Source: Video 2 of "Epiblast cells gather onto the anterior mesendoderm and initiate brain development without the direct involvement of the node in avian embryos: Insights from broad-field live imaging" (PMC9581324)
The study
The authors use live imaging of cultured early chicken embryos to study how cells of the anterior epiblast behave before and during early brain development. In other experiments they graft tissue from quail embryos into the host embryo.

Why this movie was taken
It is the basic recording of a chicken embryo, with no graft described, over a broad field. Epiblast cells were sparsely labelled with EGFP (green) by electroporation of the Supernova vectors, so that individual cells can be followed. There is one fluorescence panel. The recording runs from about stage 5 to stage 9, with a frame every 10 min; the number at top left appears to be a frame counter (0000 to 0079), so about 13 h in total. No scale bar is visible in the frames supplied, and the orientation of the embryo is not stated for the movie.

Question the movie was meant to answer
Do labelled epiblast cells move during these stages, and if so, from where, in which directions and how far?

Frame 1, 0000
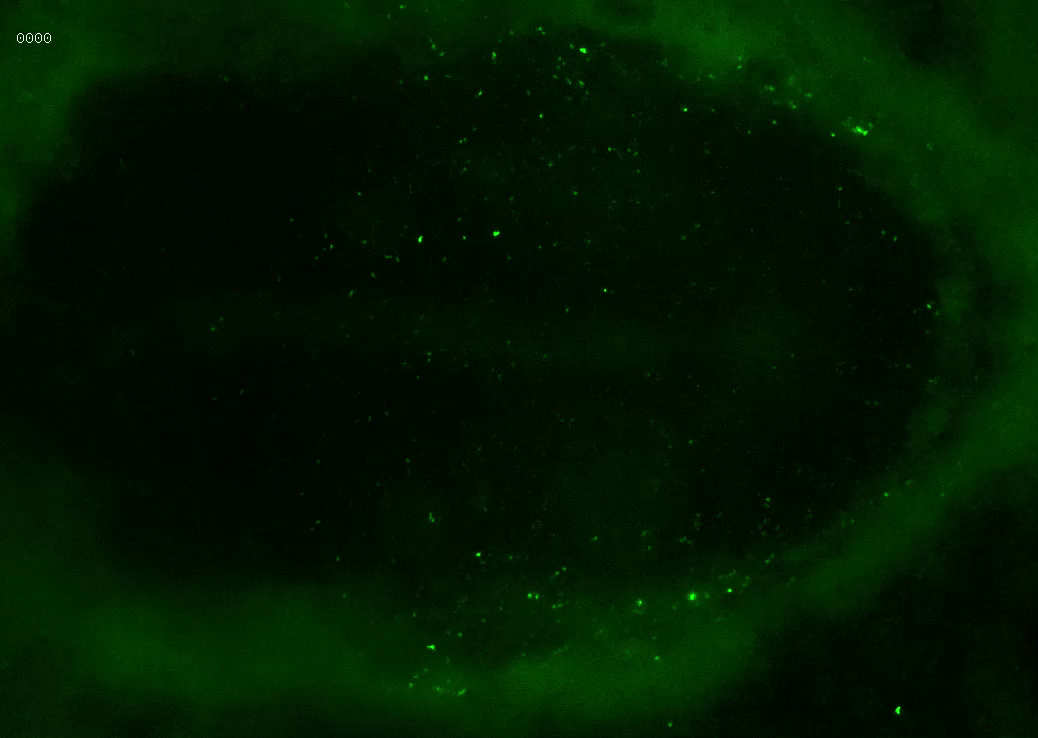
The embryo at about stage 5 is a flat disc whose upper layer, the epiblast, supplies the neural plate, the surface ectoderm and, by ingression through the primitive streak, mesoderm and endoderm. In chick generally, the node is by now laying down the axial mesoderm of the head process, while the anterior epiblast around and ahead of it includes future brain and head ectoderm. Here the thin area pellucida appears as a dark oval, ringed by the yolk-rich area opaca, whose diffuse glow is probably autofluorescence. A very faint band along the oval's long axis is probably the thicker midline tissue of the streak and head process; I cannot yet say firmly which end is the head.

Supernova vectors combine rare recombination with amplified expression, so only scattered epiblast cells make enough EGFP to be followed individually. Those cells are now dispersed on both sides of the midline, many in the lateral margins near the area opaca and few along the axis itself. Most are dim, perhaps because EGFP is still accumulating. No folds or somites are discernible, consistent with the stated stage. The test is whether these scattered cells stay put, drift with the whole sheet, or converge on the axis as the brain forms.

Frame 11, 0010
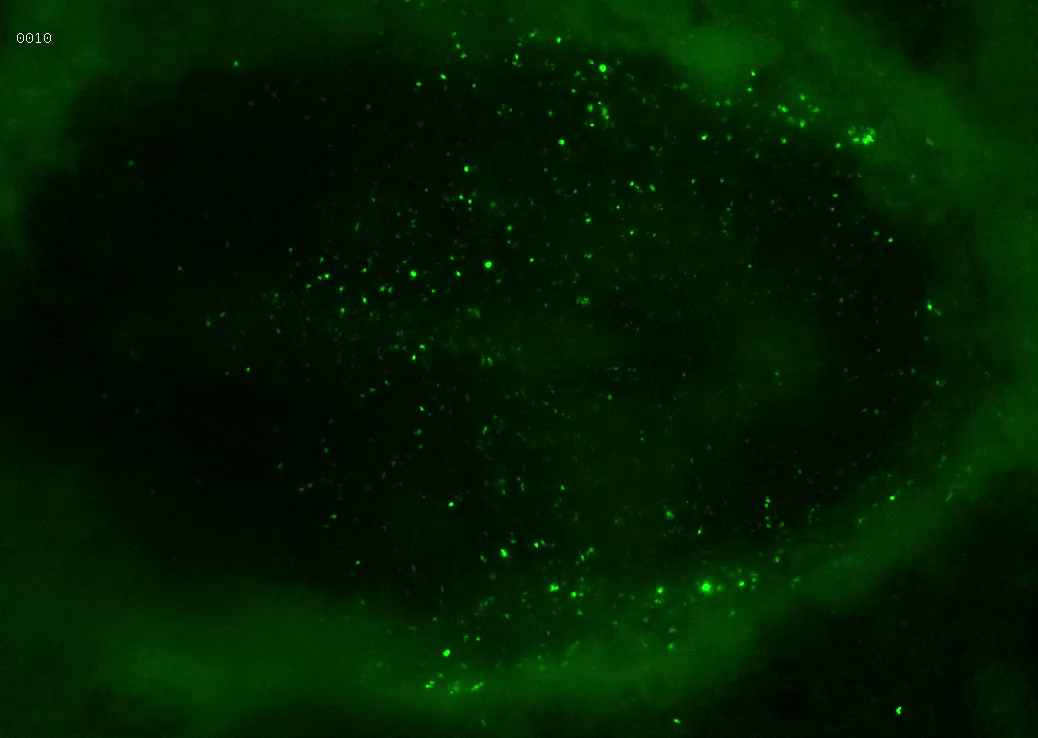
Epiblast cells on both flanks are now moving toward the midline, and the movement is steady rather than a burst. A bright pair beside the axis closes about a third of its distance to the midline in roughly 100 min while shifting slightly lengthwise. More lateral cells also move inward, but drift lengthwise in the opposite direction. Cells at the rounded end, and an isolated spot outside the embryo, barely move, so this is not drift of the whole preparation. Neighbours largely keep their arrangement, which suits coordinated flow within an epithelium. A faint, diffuse rounded patch on the axis near the rounded end, probably thickened axial tissue at the front of the head process, suggests that this is the head. If so, lateral cells move forward and inward, while the paraxial pair slips back, perhaps with node regression.

Many more cells are visible, including near the axis, so their earlier scarcity there was partly low signal. Continuing EGFP accumulation probably explains most of this increase; division may add some, since a few bright cells now have close companions.

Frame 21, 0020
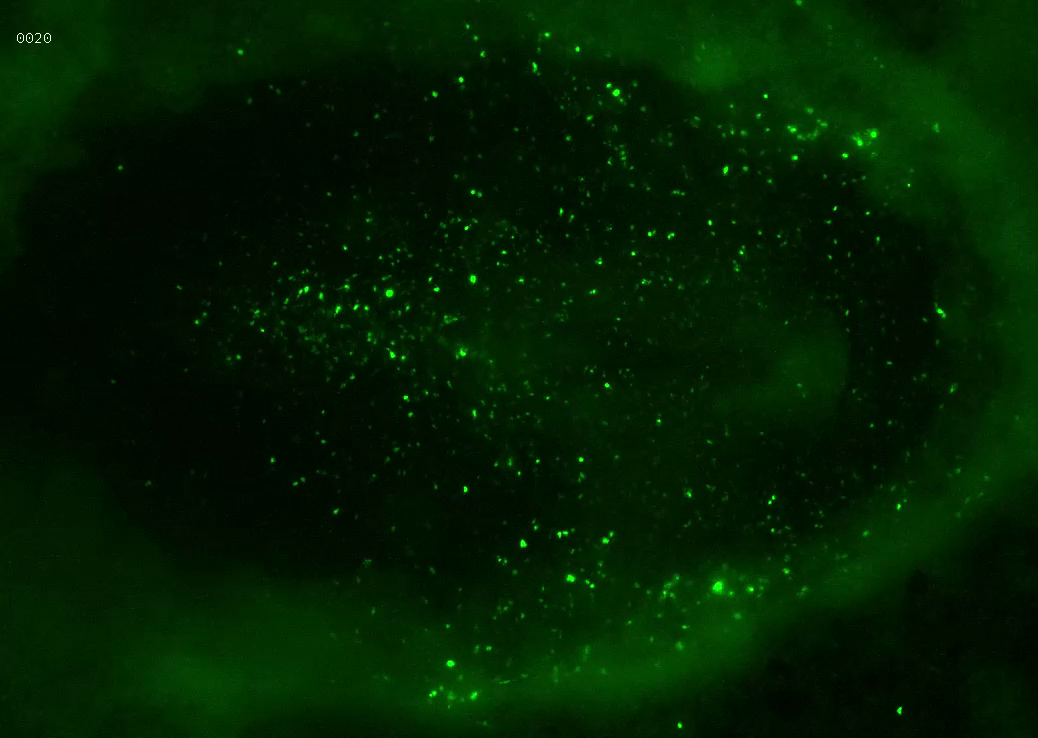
The epiblast is still converging on the axis, but at different rates across the sheet. On one flank, cells midway between margin and midline move inward roughly twice as far as many marginal cells, and farther than the bright paraxial pair. Anterior and lateral cells also drift toward the rounded end while the pair and nearby axial cells slip the other way, and the pair spreads slightly lengthwise. Narrowing across the axis with lengthening along it fits convergent extension, though sparse labels cannot show whether neighbours intercalate. Posteriorly, labelled cells now crowd into a band along the axis, where rising EGFP adds to the apparent density.

The faint axial patch has gained a sharp front edge, an arc convex toward the rounded end. This is probably the head fold beginning to form, as expected around stage 6, and it strengthens my reading that this end is the head. Cells ahead of it move little, so most of the flow supplies tissue behind the arc, probably including the future brain.

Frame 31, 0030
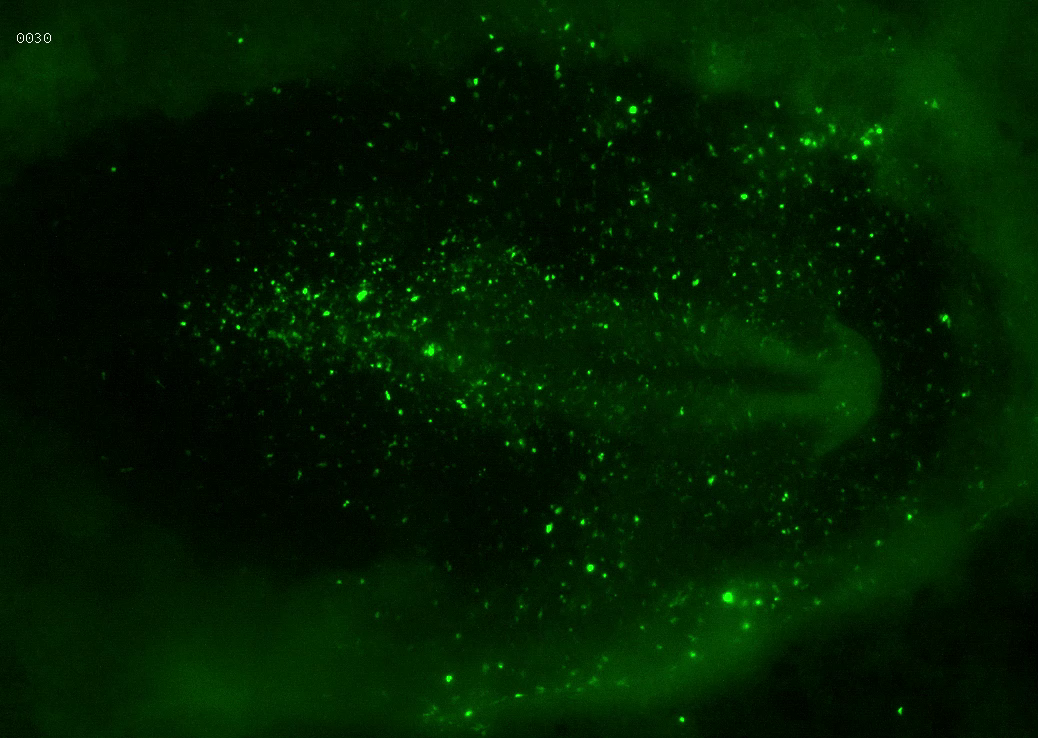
The embryo is starting to build its head: the head fold has become a sharp crescent, and behind it two thickened bands flank a darker midline. The bands are probably the rising neural folds and the gap the neural groove, as expected near stage 7, although underlying foregut or mesoderm could add to the diffuse glow. This now makes the head end clear. The bands emerge gradually as the crescent's edge advances; cells just ahead of it shift much less, so the fold is extending toward them.

The flanking epiblast still feeds this region from both sides. Head-level flank cells travel forward and inward, typically closing about a quarter of their distance to the axis, the nearest about a third and far ones about a tenth; cells at the extreme margin hardly converge and a few move slightly outward. Posterior axial cells slip backward in a denser wedge, consistent with node and streak regression. In cell tracing by others, epiblast behind the brain precursors converges and then runs backward to form anterior spinal cord (PMC10884098), so much of the wedge is probably spinal cord rather than brain. A bright axial cell and the fold tip separate by about a sixth in 100 min, so narrowing and lengthening continue together.

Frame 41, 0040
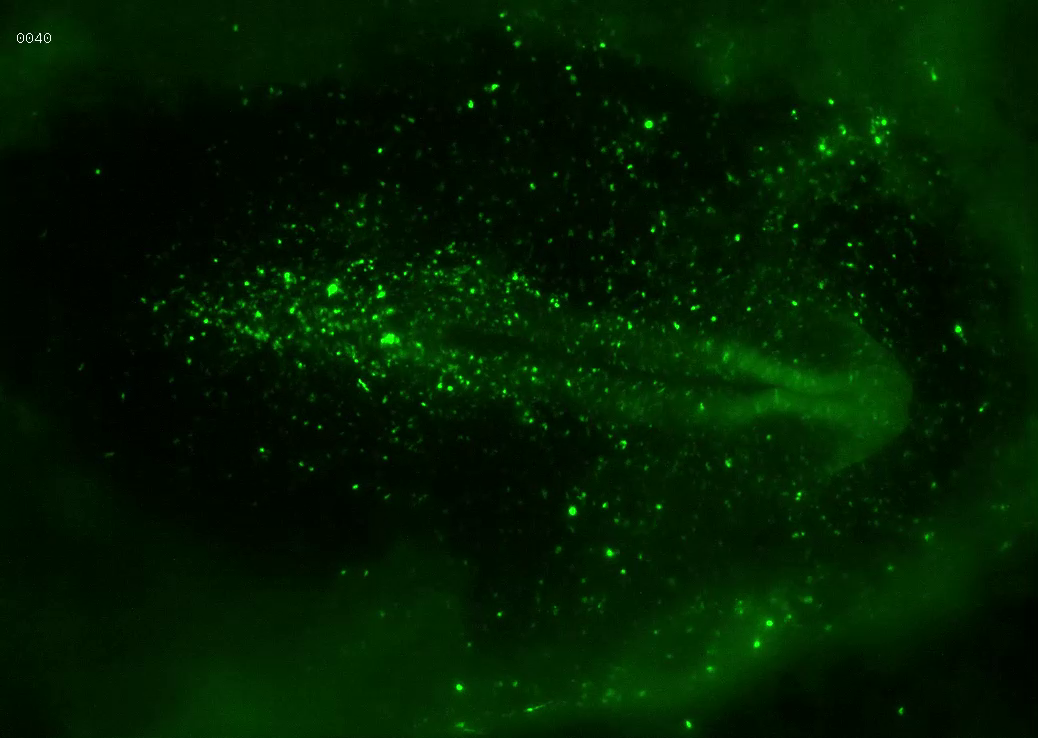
The anterior neural plate is now bending into a tube: its two neural folds have swung inward until they nearly touch just behind the head-fold tip, narrowing the groove there, while it stays open further back. The folds draw together progressively, appearing apposed only late in the interval; fusion cannot be judged. In chick generally, closure begins around the future midbrain near stage 8. Labelled cells within the folds look like short streaks across them, probably tall neuroepithelial cells tipped onto their sides as the walls rise.

The bright axial cell slips backward as the head-fold tip advances, widening their separation by about another sixth, so elongation has not slowed. Convergence also continues: head-level flank cells typically close about a fifth of their distance to the axis, easing only late in the interval, and the farther bright mid-flank cells close about a tenth, as before. Folding thus adds local narrowing to an inward flow that has barely weakened. Ectoderm just ahead of the head now moves forward about half as far as the tip.

The axis also swings by a few degrees, its head end toward one flank and its rear slightly the other way, perhaps because the two flanks pull or converge unequally. Some anterior marginal cells drift outward. One very bright marginal cell breaks into dim spots, probably by dying.

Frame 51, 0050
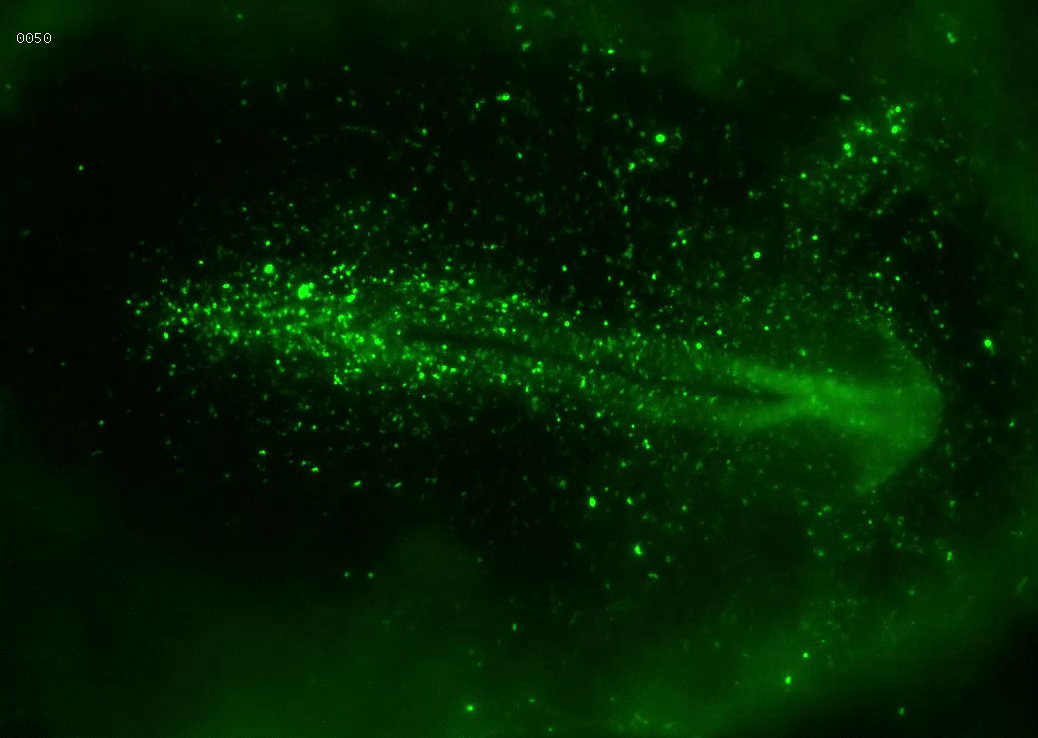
The forebrain–midbrain tube is probably being closed from a first contact site. The neural folds that nearly touched are now pressed together in an X-shaped junction, and the gap between them is lost over a short stretch behind the head-fold tip. The trunk groove remains open but narrows by roughly two fifths. A change in fold height or focus could also hide a thin gap, so fusion remains unproven.

The axis is still lengthening at both ends. The tip advances while bright posterior cells and the rear end of the groove shift backward, as expected with continuing node regression, and the posterior wedge of labelled cells tightens around the midline. The bright axial cell I had been following broke into a cluster of small, dimmer spots while its neighbours stayed sharp, so it more likely died than lost focus, although a clone spreading apart could look similar.

At head level, convergence is now weak and still falling: mid-flank cells move mostly forward, closing about 5–10% of their distance to the axis. Trunk-level flank cells still close roughly 10–15%. Cells just ahead of the head keep pace with the tip, unlike earlier, so that epiblast is now carried forward with it. Far marginal cells on both flanks also move outward, probably as the surrounding membrane expands.

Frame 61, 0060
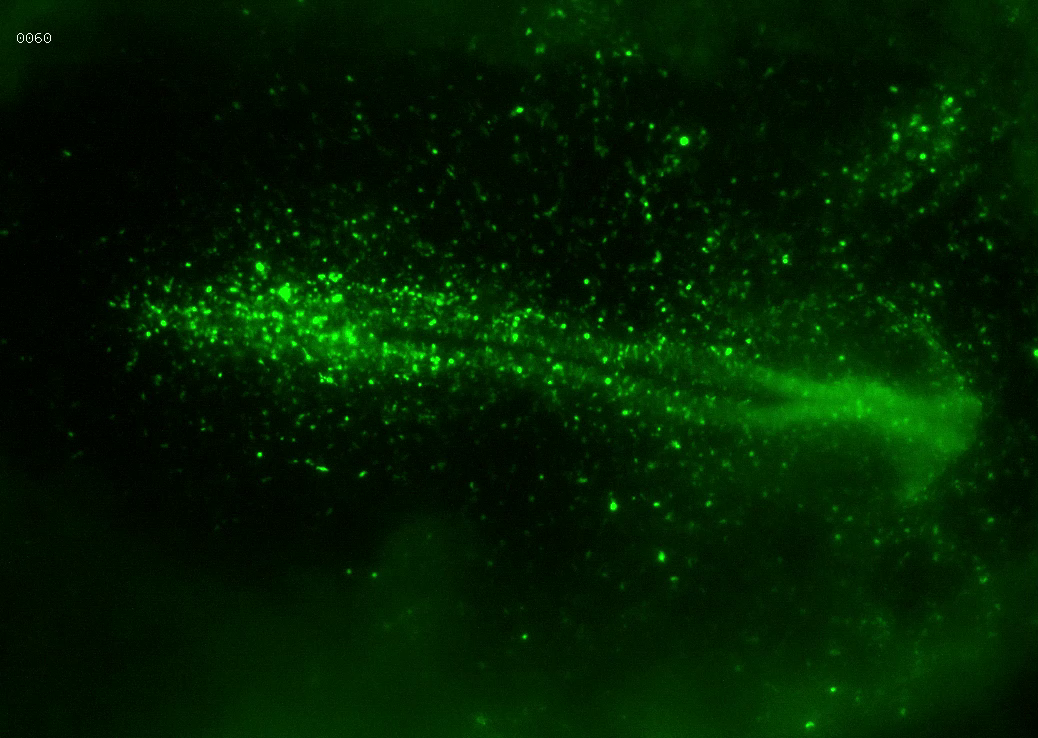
The future forebrain–midbrain is lengthening as a closed-looking tube. The single X-shaped contact has become a longer band where no gap shows, and its rear fork moves forward much less than cells in the adjacent fold. Contact therefore spreads backward relative to the tissue, as expected if the folds are zipping shut; fusion remains unresolved. The tip has changed from rounded to blunt, perhaps as the forebrain begins to widen.

The axis stretches in a graded way: posterior cells retreat, trunk-level flank cells advance modestly, and the tip advances about one and a half times as far as they do. Elongation is therefore spread along the body, with continuing node regression probably contributing at the rear.

Inward supply has nearly ended at head level but not behind it. Flank cells beside the head, including the bright mid-flank cells, close at most a few percent of their distance to the axis and travel forward, some slightly outward. Trunk-level cells on both flanks still close roughly 10–15%, and the open trunk groove narrows by about another third. Anterior marginal cells move forward or outward faster still, and ectoderm ahead of the head again keeps pace with the tip. The brain is thus left to local folding and lengthening while the trunk neural plate is still being gathered in.

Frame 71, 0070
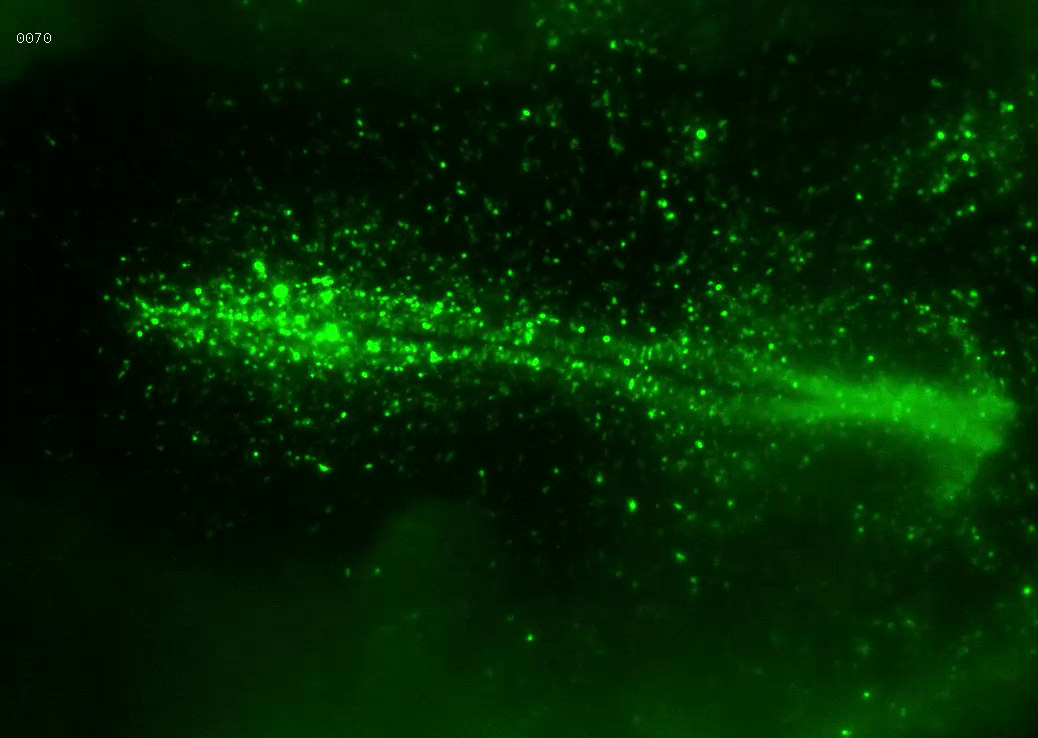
The embryo is now mainly stretching along its axis. Forward movement grows steadily toward the head: rear cells slip slightly backward, at about half their previous pace, cells at the front of the posterior wedge barely move, trunk-level flank cells advance modestly, and the head tip moves about one and a half times as far as those flank cells. Flanking ectoderm beside the head advances as much as the tip, and an anterior marginal cluster more, so the whole sheet is being extended. Axial elongation probably combines with pull from the expanding surrounding membrane; the movie cannot separate them.

The brain tube's apposed stretch lengthens only a little. Its rear fork now shifts forward roughly with nearby cells, so zipping has probably slowed here, although the folds just behind it continue to draw together. The tip has become uneven, with two blunt corners, perhaps early forebrain widening; optic vesicles are not resolved.

Head-level flank cells no longer converge at all. Trunk-level cells still do, most clearly on one flank, where they close about an eighth of their distance to the axis; on the other flank the inward movement fades. Gathering of the neural plate therefore persists longer at trunk level than at the head.

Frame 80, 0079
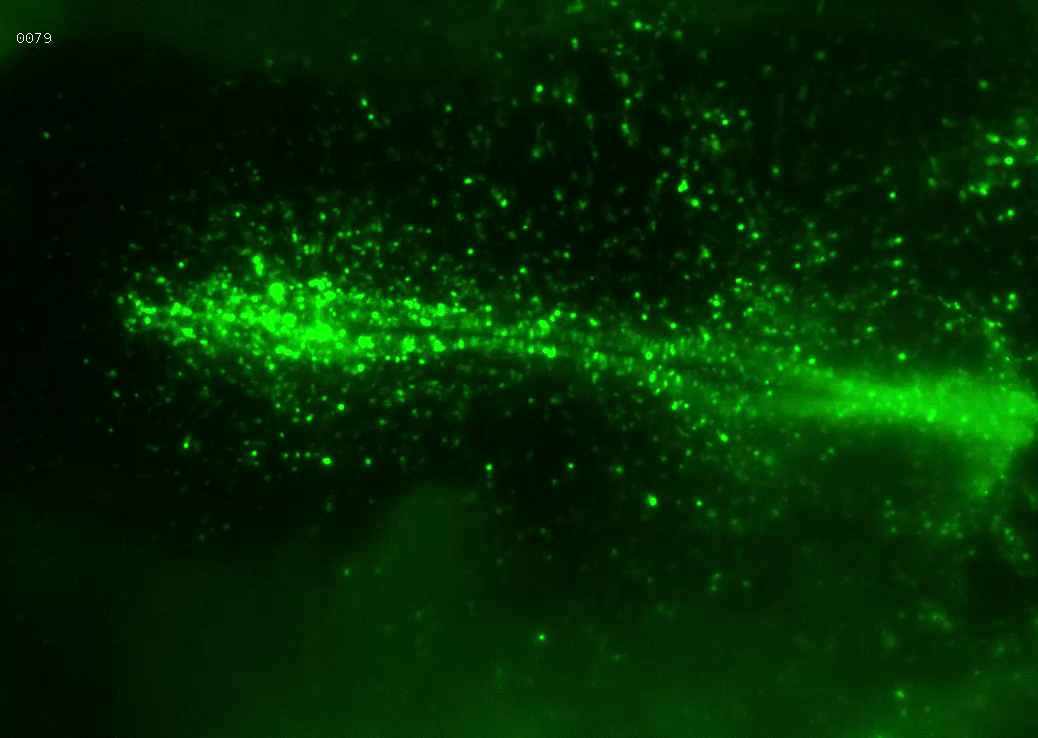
The embryo ends the recording still stretching headward. Displacement rises from a slight backward slip in the posterior wedge, through modest advance at trunk level, to about twice that in the head; the anterior marginal cluster moves farther still. The rear cells' slip is now only about a third of its fastest pace, so lengthening here is mostly forward. The head tip reaches the edge of the field, hiding any further forebrain widening.

The neural folds behind the closed-looking brain draw closer, narrowing the groove into the trunk. Labelled cells there form short streaks across the folds, as earlier in the head, so tall neuroepithelial walls are probably rising progressively backward. Trunk-level convergence has itself become weak, so this narrowing is probably mostly local folding.

The trunk shifts slightly sideways as a body: axial cells and the flank on one side move together, so that flank only seems to edge inward. On the other side, cells far from the axis move outward faster than this shift, perhaps from uneven membrane tension; beside the head no such difference shows. A very bright flank cell elongates, then breaks into dim pieces, probably dying.

Overall, labelled epiblast first converged from both flanks, then mainly extended lengthwise as folding shaped the brain.

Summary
The epiblast of this early chick embryo acts as a cohesive, flowing sheet that narrows, lengthens and then folds into a brain. Scattered EGFP cells show this, although rising EGFP also makes more of them visible. From 0 to about 400 min (frames 0000–0040), flank cells move inward while posterior axial cells slip backward, consistent with convergent extension and node regression. The head fold gains a sharp arc by about 200 min and then advances steadily, with flanking neural folds by 300 min. The folds nearly touch at 400 min and look apposed at 500 min. A longer closed-looking stretch follows by 600 min, though fusion is unproven.

As folding proceeds, convergence ends first at the head: head-level cells close about a fifth of their distance to the axis per 100 min until about 350 min, a tenth just after 400 min and almost none from 500 min. Trunk-level cells keep converging until about 700 min, and the trunk groove narrows. Lengthening then dominates; the head continues forward while backward slip, fastest around 300–400 min, falls to about a third of its peak. Somites are not resolved, so the final stage rests on the background.

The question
Labelled cells clearly move, and their paths depend on where they start. Flank cells ahead of the posterior wedge travel forward and inward (0000–0040), then, beside the head, mainly forward (0050–0079). Cells near the posterior axis converge and then slip backward: a bright paraxial pair closes roughly 35–50% of its distance to the midline by 0020. Tracing in such embryos places brain precursors in the forward stream and anterior spinal cord precursors in the backward one (PMC10884098). One bright flank cell closes about a third by 0040 and, over the whole movie, travels forward two to three times as far as inward. Marginal cells converge little, and some move outward.

The movie answers partly: directions and relative distances are clear, but absolute distances need a scale, and ten-minute intervals with crowding limit single-cell tracking. The original study reports 70–110 µm/h, with many head ectoderm precursors starting over 500 µm from the axis (PMC9017232). The movie alone cannot establish fates or which anterior cells enter particular brain regions. It also cannot show what attracts the cells; that study's grafts point to the anterior mesendoderm.

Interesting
First, head-level convergence begins to fade near 350–400 min, as the folds approach, and is nearly gone by 500 min, while the trunk continues. Folding may take over narrowing, or the supply of converging cells may end independently. I am fairly sure of the timing, not of a causal link. Blocking fold apposition while tracking flank cells would test it.

Second, ectoderm ahead of the head moves little early, at about half the tip's pace at 300–400 min, and keeps pace with it from about 400 min. It may become mechanically coupled to the head, or the expanding membrane may pull both. The change is fairly clear; its cause is a guess. Laser cuts ahead of the head or at the membrane margin, with recoil measured, could separate these.

Third, the two flanks are not equal. One converges faster at the start, the axis swings about 5° between roughly 250 and 450 min, and late in the movie the far cells of one flank move outward while the trunk shifts bodily toward them. The original study also saw convergence start at different times on the two sides (PMC9017232). Unequal timing or uneven culture tension could explain this, and intrinsic left–right asymmetry is possible; confidence is low. Repeated embryos with known orientation, and tension deliberately altered on one side, would test this.

